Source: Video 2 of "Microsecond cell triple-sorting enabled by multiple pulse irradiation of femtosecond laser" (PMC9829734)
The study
The authors build a microfluidic sorter with three outlets. A fluorescent bead or cell is detected in flow, and an electronic discriminator fires no, one or two femtosecond laser pulses according to its brightness. The pulses are focused in a pocket in the channel wall, to exert an impulsive force on the passing object.

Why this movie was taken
It shows the bead sorting procedure in the double-pulse condition, used for strongly fluorescent beads (10 µm in the paper's tests). There are no cells. It is a single greyscale transmitted-light view; fluorescence is not shown. The straight channel is 70 µm wide, with a pocket 40 µm wide and 60 µm long on its lower wall in the frame. The three branches at left are taken to be the outlets, so flow should run right to left. Stated settings: 8 µJ per pulse, 6 µs between pulses, bead speed about 200 mm/s. The camera ran at 100,000 frames per second (10 µs per frame if none were dropped); no clock or scale bar is visible.

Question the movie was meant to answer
What path does the bead take when two pulses are fired in the pocket, and which outlet does it enter?

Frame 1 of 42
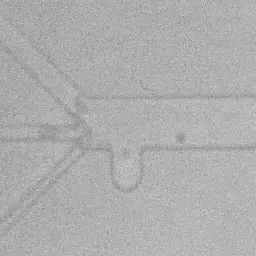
This is a cell-sorting device tested with a bead standing in for a cell, so any movement here is fluid mechanics rather than cell behaviour. Water in a channel this narrow should flow smoothly (Reynolds number roughly 14 at 200 mm/s), and an undisturbed bead should stay close to its streamline. Its height across the channel therefore largely decides which of the three branches, upper, middle or lower, it enters.

The sorter changes that height. In water, a tightly focused femtosecond pulse is known to ionise the liquid, launching a pressure wave and a short-lived cavitation bubble. In the pocket, that expansion should drive liquid out through the mouth and push a passing bead toward the opposite wall. The experiment asks how far two pulses 6 µs apart, shorter than one frame, displace it, and into which outlet.

The system is now at rest apart from the flow. The bead, presumably the small dark disc, lies upstream of the pocket, its centre about 14 µm from the pocket-side wall and some 75 µm short of the pocket's midline, scaled from the channel width. No bubble is visible, so the pulses have apparently not fired. A faint mark in the pocket mouth could be residue or a surface defect; later frames will show whether it moves.

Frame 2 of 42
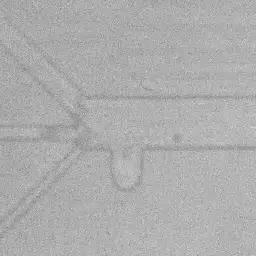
The flow is carrying the bead toward the pocket, with no sign yet of a laser push. The bead has moved about 4 to 5 µm downstream, confirming right-to-left flow, and its distance from the pocket-side wall is unchanged within the blur. That is what viscous drag along a nearly straight streamline should produce. No bubble or liquid disturbance is visible in the pocket, and the bead is still about 70 µm short of the pocket's midline.

The step is longer than the 2 µm expected from 200 mm/s and 10 µs per frame. The bead may be travelling faster, or frames may have been dropped from the posted movie; one step of a blurred disc cannot tell these apart.

The faint mark in the pocket mouth has stayed put while the bead advanced, so it is probably fixed to the device, although slow liquid in the pocket could also hold a free particle there for this long.

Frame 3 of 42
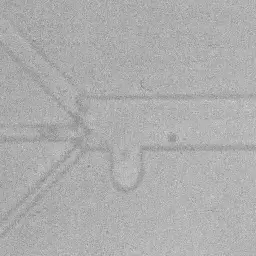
The bead is still being carried passively toward the pocket, and nothing suggests the laser has acted. It has moved another 6 µm or so downstream, leaving its centre about 62 µm short of the pocket's midline. It remains 13 to 14 µm from the pocket-side wall, so no sideways force on it is detectable, and no bubble shows in the pocket.

Two steps now average about 6 µm, roughly three times the 2 µm expected, so blur in one step no longer explains the mismatch. Either the bead is faster than stated, near 600 mm/s if no frames are missing, or each posted frame spans about 30 µs at 200 mm/s. The movie alone cannot separate these. The step is at most slightly longer than the last, and a straight channel gives the bead little reason to accelerate, so uncertain bead centres or uneven frame sampling are likelier than a real change of speed.

The mark in the pocket mouth has again stayed put, which favours a fixed feature.

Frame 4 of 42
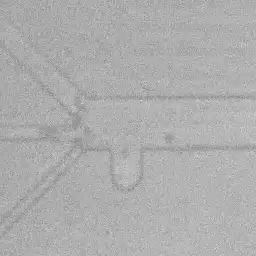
The flow is still carrying the bead toward the pocket, and there is still no sign of a laser push. The bead has advanced about 4 µm, leaving its centre roughly 58 µm short of the pocket's midline. It stays about 14 µm from the pocket-side wall, so it is still following its original streamline. No bubble or outward displacement of liquid is visible in the pocket.

This shorter step weakens any idea that the bead is speeding up. The three steps average 5 to 6 µm, and their unevenness probably comes from locating a blurred disc or from irregular frame sampling. The mismatch with the expected 2 µm per frame remains. At this pace the bead should reach the pocket's upstream edge in about seven frames and its midline in about ten, so a pulse timed to its passage would come later.

The mark in the pocket mouth persists in nearly the same place, its small apparent shift within image noise.

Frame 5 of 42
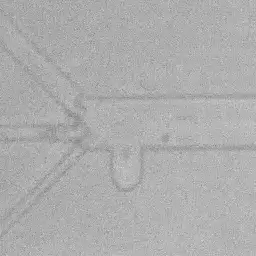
The bead is still being carried passively, with no laser push yet. It has moved about 5 to 6 µm closer, leaving its centre roughly 53 µm short of the pocket's midline and 31 µm from its upstream edge. Its distance from the pocket-side wall is still about 14 µm, so drag along its original streamline is enough to explain the motion. No bubble has appeared in the pocket.

This step matches the four-step average of about 5.5 µm, which supports steady transport and suggests that the earlier unevenness was mostly measurement or sampling error. It does not settle whether the bead is faster than stated or frames were dropped.

The mark in the pocket mouth now looks more diffuse and perhaps a few micrometres deeper. With this much compression noise, that is not clear movement, but it leaves open a loose particle in slowly moving pocket liquid as well as a fixed feature.

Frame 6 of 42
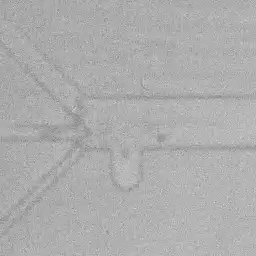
The flow is still carrying the bead passively, and nothing yet indicates a laser push. The bead has advanced about 6 µm, leaving its centre roughly 47 µm short of the pocket's midline and 25 µm from its upstream edge. It remains about 14 µm from the pocket-side wall, so it has kept its streamline and no sideways force is detectable. No bubble is visible in the pocket.

Five steps now average about 5.6 µm, consistent with steady viscous transport; the conflict with the stated speed and frame rate is unresolved. At this pace the bead's centre would reach the pocket's upstream edge in four or five frames.

The mark in the pocket mouth has not continued the deeper shift suspected last time, which weakens the loose-particle idea and again favours a fixed feature. A faint arc beyond the opposite wall lies outside the liquid and was already partly visible, so it is not evidence of a pressure wave.

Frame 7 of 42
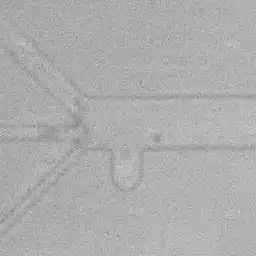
The flow is still carrying the bead toward the pocket, with no sign that a laser pulse has fired. The bead has advanced about 6 µm, putting its centre roughly 42 µm short of the pocket's midline and 20 to 22 µm from its upstream edge. It is still about 14 µm from the pocket-side wall, so it has neither been pushed across the channel nor begun to drift toward the opening.

A 10 µm polystyrene-like bead in water should adjust to the surrounding flow within about 6 µs, so this straight, even path probably reports undisturbed liquid around it. Any strong flow driven from the pocket should therefore show quickly as sideways motion.

The pocket holds no visible bubble. The mark in its mouth is fainter and more diffuse, but compression changes its appearance between frames, so neither movement nor dissolution can be inferred.

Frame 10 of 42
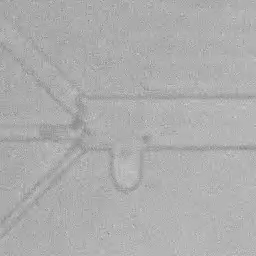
The flow has delivered the bead almost to the pocket, still without a visible laser push. It has moved about 14 to 15 µm over three frames, leaving its centre roughly 27 µm short of the pocket's midline and 6 µm from the upstream edge. Its leading side is therefore close to the lip. Its distance from the pocket-side wall is 13 to 14 µm, and any drift toward the opening is within the blur.

The single steps remain uneven, but the nine-step average of about 5.3 µm still fits steady transport. Ahead, the wall gives way to pocket liquid, which in side cavities like this usually recirculates slowly while the main stream passes over the mouth. A slight dip toward the pocket would thus be passive, whereas a jump toward the opposite wall would indicate the laser.

No bubble is visible. The mark in the mouth changes shape but stays in place, again favouring a fixed feature.

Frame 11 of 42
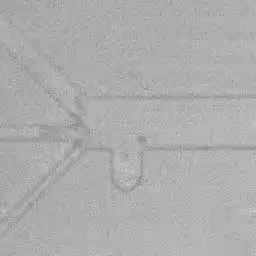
The bead is now entering the stretch where the pocket opens beside it, and the flow alone still explains its motion. It has moved about 5 µm, matching the running average, so its centre is roughly level with the pocket's upstream edge and 22 µm short of the midline. It lies 12 to 13 µm from the line of the pocket-side wall, perhaps 1 µm closer than before. That is within the blur, but its direction, toward the opening, would suit streamlines dipping slightly where the wall ends and is opposite to the expected laser push.

The pocket still shows no bubble, so there is no visible sign of a pulse. At this pace the bead should reach the midline in about four frames.

The mark in the mouth looks more compact and may lie a few micrometres deeper. Its changing outline makes this unreliable, so slow pocket circulation carrying a particle remains possible.

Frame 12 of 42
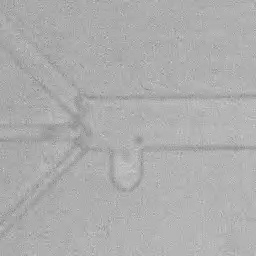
The bead is now riding past the open mouth of the pocket, still carried by the flow with no visible laser push. It has advanced about 5 µm, the usual pace, so its centre is about 4 µm beyond the upstream lip and 17 µm short of the midline. It lies about 12 µm from the line of the pocket-side wall. Compared with about 14 µm during the approach, this makes a slight dip toward the opening more credible, though it is still close to the blur. Liquid spreading a little into the mouth, where the wall no longer confines it, would probably produce such a dip. A push from the pocket would send the bead the other way.

No bubble is visible in the pocket. Its outline and the branch walls sharpened together, which points to image compression, not a pulse. The mark in the mouth is now a faint smear, so the deeper position suggested last time is not supported.

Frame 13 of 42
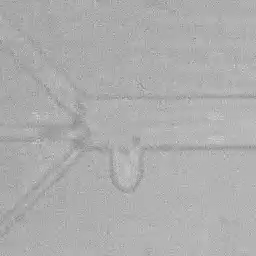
The flow is still carrying the bead across the open pocket mouth, and there is no clear sign that a pulse has fired. The bead has advanced about 3 to 4 µm, leaving its centre roughly 13 µm short of the midline. It remains about 12 µm from the line of the pocket-side wall, so it has not been pushed toward the opposite wall. The slight dip toward the opening has not measurably deepened, which fits streamlines bending only a little over the mouth.

The step is shorter than average, but the bead's edge is broken up by compression here, so real slowing cannot be claimed. Losing the wall beside it should, if anything, slightly reduce drag on the nearby liquid.

No distinct bubble is visible in the pocket. The altered texture there and at the branch junction matches changes across the whole image, so it is not evidence of cavitation. The mark in the mouth is compact again and essentially in place, supporting a fixed feature.

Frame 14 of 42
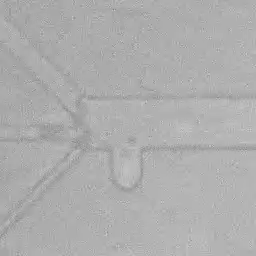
The bead is still crossing the pocket mouth passively, with no sign that the laser has fired. Its centre has advanced about 6 µm, putting it roughly 14 µm past the upstream lip and 7 to 8 µm short of the pocket's midline. Together with the short previous step, this averages about 5 µm, so the bead has probably kept its pace and the apparent slowing was a location error.

It remains about 12 µm from the line of the pocket-side wall. The slight dip has therefore levelled off, as expected if the main stream skims over the mouth and the pocket liquid exchanges little with it. Steady suction into the pocket would probably have drawn the bead deeper.

The pocket contains no distinct bubble, and the sharper walls and branches again reflect compression. The bead should reach the midline in one or two frames, where liquid driven out of the mouth would probably push it most directly across the channel.

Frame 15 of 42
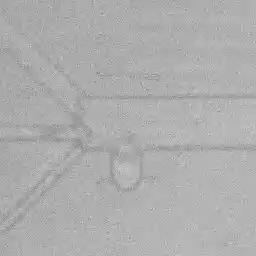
The liquid at the pocket mouth has probably just been disturbed by the laser, and the bead is starting to feel it. The bead's blurred image has moved about 3 to 4 µm downstream and about 3 µm away from the pocket, leaving its centre some 3 µm short of the midline and roughly 15 µm from the line of the pocket-side wall. This reverses the slight dip and has the direction expected if liquid is being driven out of the mouth.

At the same moment the pocket's contrast is rearranged: a pale rounded patch lies in the mouth just behind the bead, with darker zones beside and below it. These could be refraction from a young bubble or from its outflow, although no clear bubble edge is visible. The whole image is also re-rendered by compression here, and the bead is smeared, so one frame is not proof. Continued sideways motion would confirm a push. The two pulses could not be resolved separately at this frame rate.

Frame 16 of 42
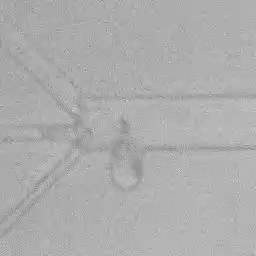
The laser has evidently acted: liquid driven out of the pocket is carrying the bead across the channel. The bead has moved about 16 µm away from the pocket in one frame while advancing only about 6 µm, so it now lies just past the midline, roughly 31 µm from the pocket-side wall and almost mid-channel. Passive flow cannot explain sideways motion several times larger than any earlier drift, which confirms the push suspected last time.

The bead's image is stretched across the channel, probably by motion during the exposure. Behind it, a dark rounded outline fills the mouth and a dark zone borders the pocket's upstream wall. In related femtosecond-laser work, cavitation bubbles a few tens of micrometres across last about 10 µs and often leave gas behind when they contract (PMC9643501). The dark shapes are therefore probably the last of the cavitation bubbles or gas left by them, although refraction in the jet may contribute and compression blurs the distinction.

The sideways speed is about 1.6 m/s at 10 µs per frame, or 0.5 m/s at 30 µs. The outlet is still undecided.

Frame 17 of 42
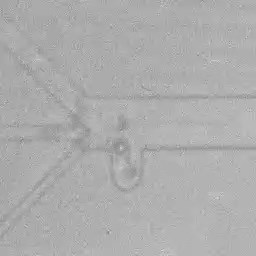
The push is fading quickly, and viscous drag is bringing the bead back to the main stream's motion. It has moved only about 3 µm farther from the pocket, against about 16 µm in the previous frame, while still advancing a few micrometres. It now lies near mid-channel, roughly 34 µm from the pocket-side wall, about 20 µm farther than on approach. Having little inertia, a bead this small stops moving sideways almost as soon as the liquid around it does, so the outflow itself has probably weakened.

The laser seems to have left gas in two places. A dark ring about 20 to 25 µm wide with a bright centre sits at the downstream side of the mouth, the pattern expected of a gas bubble refracting the light. The dark zone formerly along the pocket's upstream wall has drawn together into a compact patch about 19 µm wide, deeper and more central, as gas pulled round by surface tension would. Gas of this kind often remains after a femtosecond cavitation bubble contracts (PMC9643501), but the image alone does not prove what either body is.

The outlet remains undecided.

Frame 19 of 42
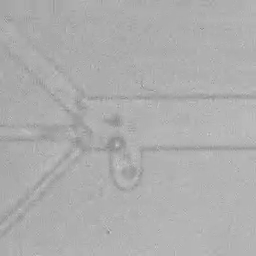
The jet's push on the bead is nearly spent, and the main stream is now carrying it along a new, displaced path. Over two frames the bead has moved about 10 µm downstream, back at its approach pace, but only about 3 µm farther from the pocket. It lies about 37 µm from the pocket-side wall, just beyond mid-channel, against 14 µm on approach. It has not sprung back, so the impulse appears to have given it a lasting change of streamline.

The bead's dark image has also gained a smaller tail on its downstream side and is now wider than one 10 µm bead. A second small object, such as debris or a little gas, may have been swept up with it, though compression smears the outline.

The ring has left the pocket mouth, moving about 5 µm into the channel and 6 µm downstream, more slowly than the bead, as expected in slower liquid near the wall. Its unchanged size argues against a collapsing cavitation bubble and favours a residual gas bubble. The dark patch deep in the pocket stays put and keeps its size, so it too is probably trapped gas.

The bead is approaching the branch point between the middle and upper outlets; either remains possible.

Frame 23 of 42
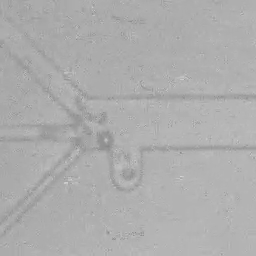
The main stream is carrying the displaced bead toward the upper outlet, and the laser's lasting effect is now its height in the channel. The darkest part of its image has moved about 16 to 18 µm downstream in four frames, somewhat below the approach pace. It has drifted only about 3 to 5 µm farther from the pocket-side wall, to roughly 41 µm, a slow drift that fits streamlines bending toward the upper branch. It now lies on the upper side of the wedge dividing the upper and middle outlets, so upper is likely, though it has not entered.

The tail seen earlier has separated from the main dark spot, leaving two spots about 18 µm apart that travel together at the same height. Each is about 10 µm wide, so they are probably two objects rather than one smeared bead. The rear one is continuous with the bead's earlier dark image, but debris, gas or a second particle cannot be told from a bead here.

The ring has advanced about 15 µm and risen about 5 µm, keeping its size, as a gas bubble carried by slower near-wall liquid would. The deep pocket patch has hardly moved.

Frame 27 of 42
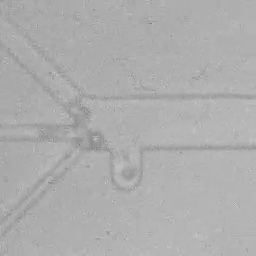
The main stream is now turning the displaced objects into the upper outlet, and the leading one is already there. Over four frames the leading spot has moved about 26 µm downstream and risen about 18 µm, so it lies inside the mouth of the upper branch. The rear spot, continuous with the bead's earlier image, has moved about 23 µm downstream but risen only about 5 µm, to roughly 46 µm from the pocket-side wall. It is still just outside the branch, on the upper side of the dividing wedge.

This smooth turn at about the usual pace, long after the jet faded, fits streamlines bending into the branch rather than a second push. The gap between the spots has widened to about 27 µm, probably because the leader has entered liquid that is already speeding into the branch. Which of the two is the bead is uncertain, but both are on course for the same outlet.

The ring has advanced only about 12 µm and hardly risen, keeping to slow liquid near the wall, so this gas bubble is probably bound for the middle or lower outlet. The deep pocket patch remains, sheltered from the main flow.

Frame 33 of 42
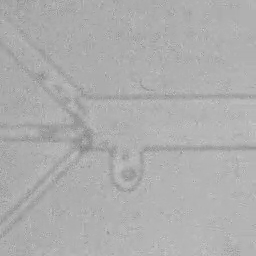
The upper outlet has now received everything the jet pushed aside, which answers the movie's main question. The leading spot runs up the branch at about 9 µm per frame, nearly twice the approach pace, while the rear spot, which continues the bead's earlier image, clears the wedge and enters behind it. A third, fainter spot now shows between them. The ring slows over the same frames, so uneven frame sampling alone is unlikely; liquid probably speeds up as it squeezes into the narrower branch.

The first two spots are now about 47 µm apart, as expected if each accelerates on entering. Both stay near the branch's inner wall, on the middle-outlet side. That is where a streamline passing close to the dividing wedge should lead, so the deflection seems to have cleared the wedge by only a modest margin.

The ring has crept about 13 µm to the wedge beside the lower outlet, where it has lost its clear bright centre and stretched to nearly twice as long as wide. A gas bubble pressed against the narrow opening would deform like this. The deep pocket patch persists, and a small mark in the mouth is compact again, perhaps the original fixed feature.

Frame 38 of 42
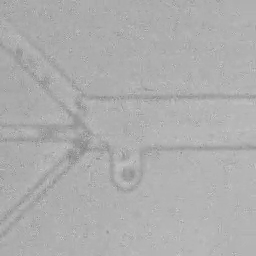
The upper outlet is carrying the displaced objects away, so the sorting decision holds with no return toward the middle outlet. The leading dark spot has moved about 46 µm farther up the branch in five frames, roughly 9 µm per frame, still faster than the approach, and stays near the inner wall, as smooth viscous flow should keep it. The rear spot, continuous with the bead's earlier image, follows about 50 µm behind at nearly the same pace, about 8 µm per frame. The fainter third spot travels between them.

The similar pace of all three shows that the stretching at the branch entrance is mostly over. They may be the bead plus gas, debris or a second particle. Which one is the bead is uncertain, but all took the upper outlet.

Meanwhile the ring has turned the lower wedge and lengthened into a dark plug about 40 µm long and 15 µm wide in the mouth of the lower outlet. A gas bubble squeezed into a narrow branch would take this shape, and it was not pushed far enough across the channel to go elsewhere. The deep pocket patch has stayed put, still sheltered from the stream.

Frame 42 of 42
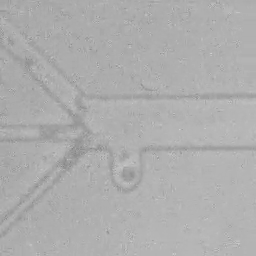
The upper outlet keeps carrying its objects away, so the push at the pocket has become a completed sort. The rear spot, which continues the bead's earlier image, has run about 35 µm farther up the branch in four frames, 8 to 9 µm per frame, hugging the inner wall as smooth flow should keep it. The leading spot has left the view, and the fainter middle one now runs about 37 µm ahead of the rear spot. Which one is the bead stays uncertain, but none has gone to another outlet.

The gas from the ring has slid roughly 10 µm farther into the lower outlet as a long plug, slowly, as expected for a bubble filling a narrow branch. The pocket patch has not washed out or shrunk since the push, which suits trapped gas better than heated liquid or a passing swirl.

The movie thus shows a brief outward push, mostly within three frames, a lasting streamline change, then the upper outlet. It cannot separate the two pulses or show the bead's fluorescence.

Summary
A bead in smooth, narrow-channel flow keeps its streamline until liquid driven from the side pocket moves it to another. Times assume 10 µs per frame. The bead's steps of about 5.3 µm, against 2 µm expected, mean that true times may be nearly three times longer if frames were dropped; in the companion single-pulse bead movie the bead does advance about 2 µm per frame.

From 0 to 130 µs (frames 1–14), the flow carried the bead passively about 14 µm from the pocket-side wall, with a 2 µm dip over the mouth. At 140 µs (frame 15) the pocket's contrast changed and the bead began to move away. It jumped about 16 µm sideways by 150 µs (frame 16), then drag quickly damped that motion. By 180 µs (frame 19) it was near mid-channel, about 37 µm from that wall, and did not spring back.

The main stream then bent it toward the upper outlet. Its image had separated into two spots, then three; the first entered the branch by 260 µs (frame 27) and the others by 320 µs (frame 33). A ring, probably a gas bubble, left the pocket, crept along the wall and squeezed into the lower outlet, while a dark patch stayed behind in the pocket.

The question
The bead runs along the pocket-side wall, is pushed about 25 µm across the channel as it passes the pocket, then follows its new streamline into the upper outlet. Frames 1–14 show the approach, 15–17 the push, 19–27 the displaced path and 27–42 the outlet.

The movie answers the path clearly up to the branch. The outlet is clear too: three dark spots travel together after the push, and although the bead among them is uncertain, all took the upper branch. This movie alone does not show that two pulses were needed, because they are closer together than one frame. In the companion single-pulse bead movie, a bead starting about 11 µm from the wall is moved only about 10 µm at first and enters the middle outlet, which supports a larger push from two pulses. That is one bead each, at different apparent speeds, and there is no no-pulse run.

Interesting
First, the dark pocket patch, about 19 µm across, lasts from frame 17 to 42 without shrinking. Similar patches remain in the companion single-pulse bead and double-pulse cell movies. Trapped gas is the likeliest reading, since gas left by femtosecond cavitation in water-based media can last for milliseconds or more (PMC9643501). Leftover gas might alter the push on the next cell. I am confident that it persists, and fairly sure that it is gas. Repeated firing at varied intervals, with degassed liquid as a control, would test this.

Second, the ring keeps its size while drifting, then becomes a plug about 40 µm long in the lower outlet. The companion double-pulse cell movie shows a similar ring doing the same; the single-pulse bead movie shows no such ring leaving. A plug could briefly raise that branch's resistance and shift the streamlines that decide the next sort. Its being gas is well supported; the effect on sorting is a guess. Tracking unsorted beads just after a plug enters would test it.

Third, the bead's image becomes three spots after the push. Entrained gas, debris or a second particle could explain this; for cells, fragments or unwanted neighbours would matter. That they are separate objects is likely, but what they are is unknown. The bead's sideways speed, roughly 0.5 to 1.6 m/s, also raises the question of harm to cells, although a sorter using spark-made cavitation bubbles reported little effect on HeLa viability (PMC9117265). Simultaneous fluorescence imaging, outlet counts and dye uptake after no, one or two pulses would test both.

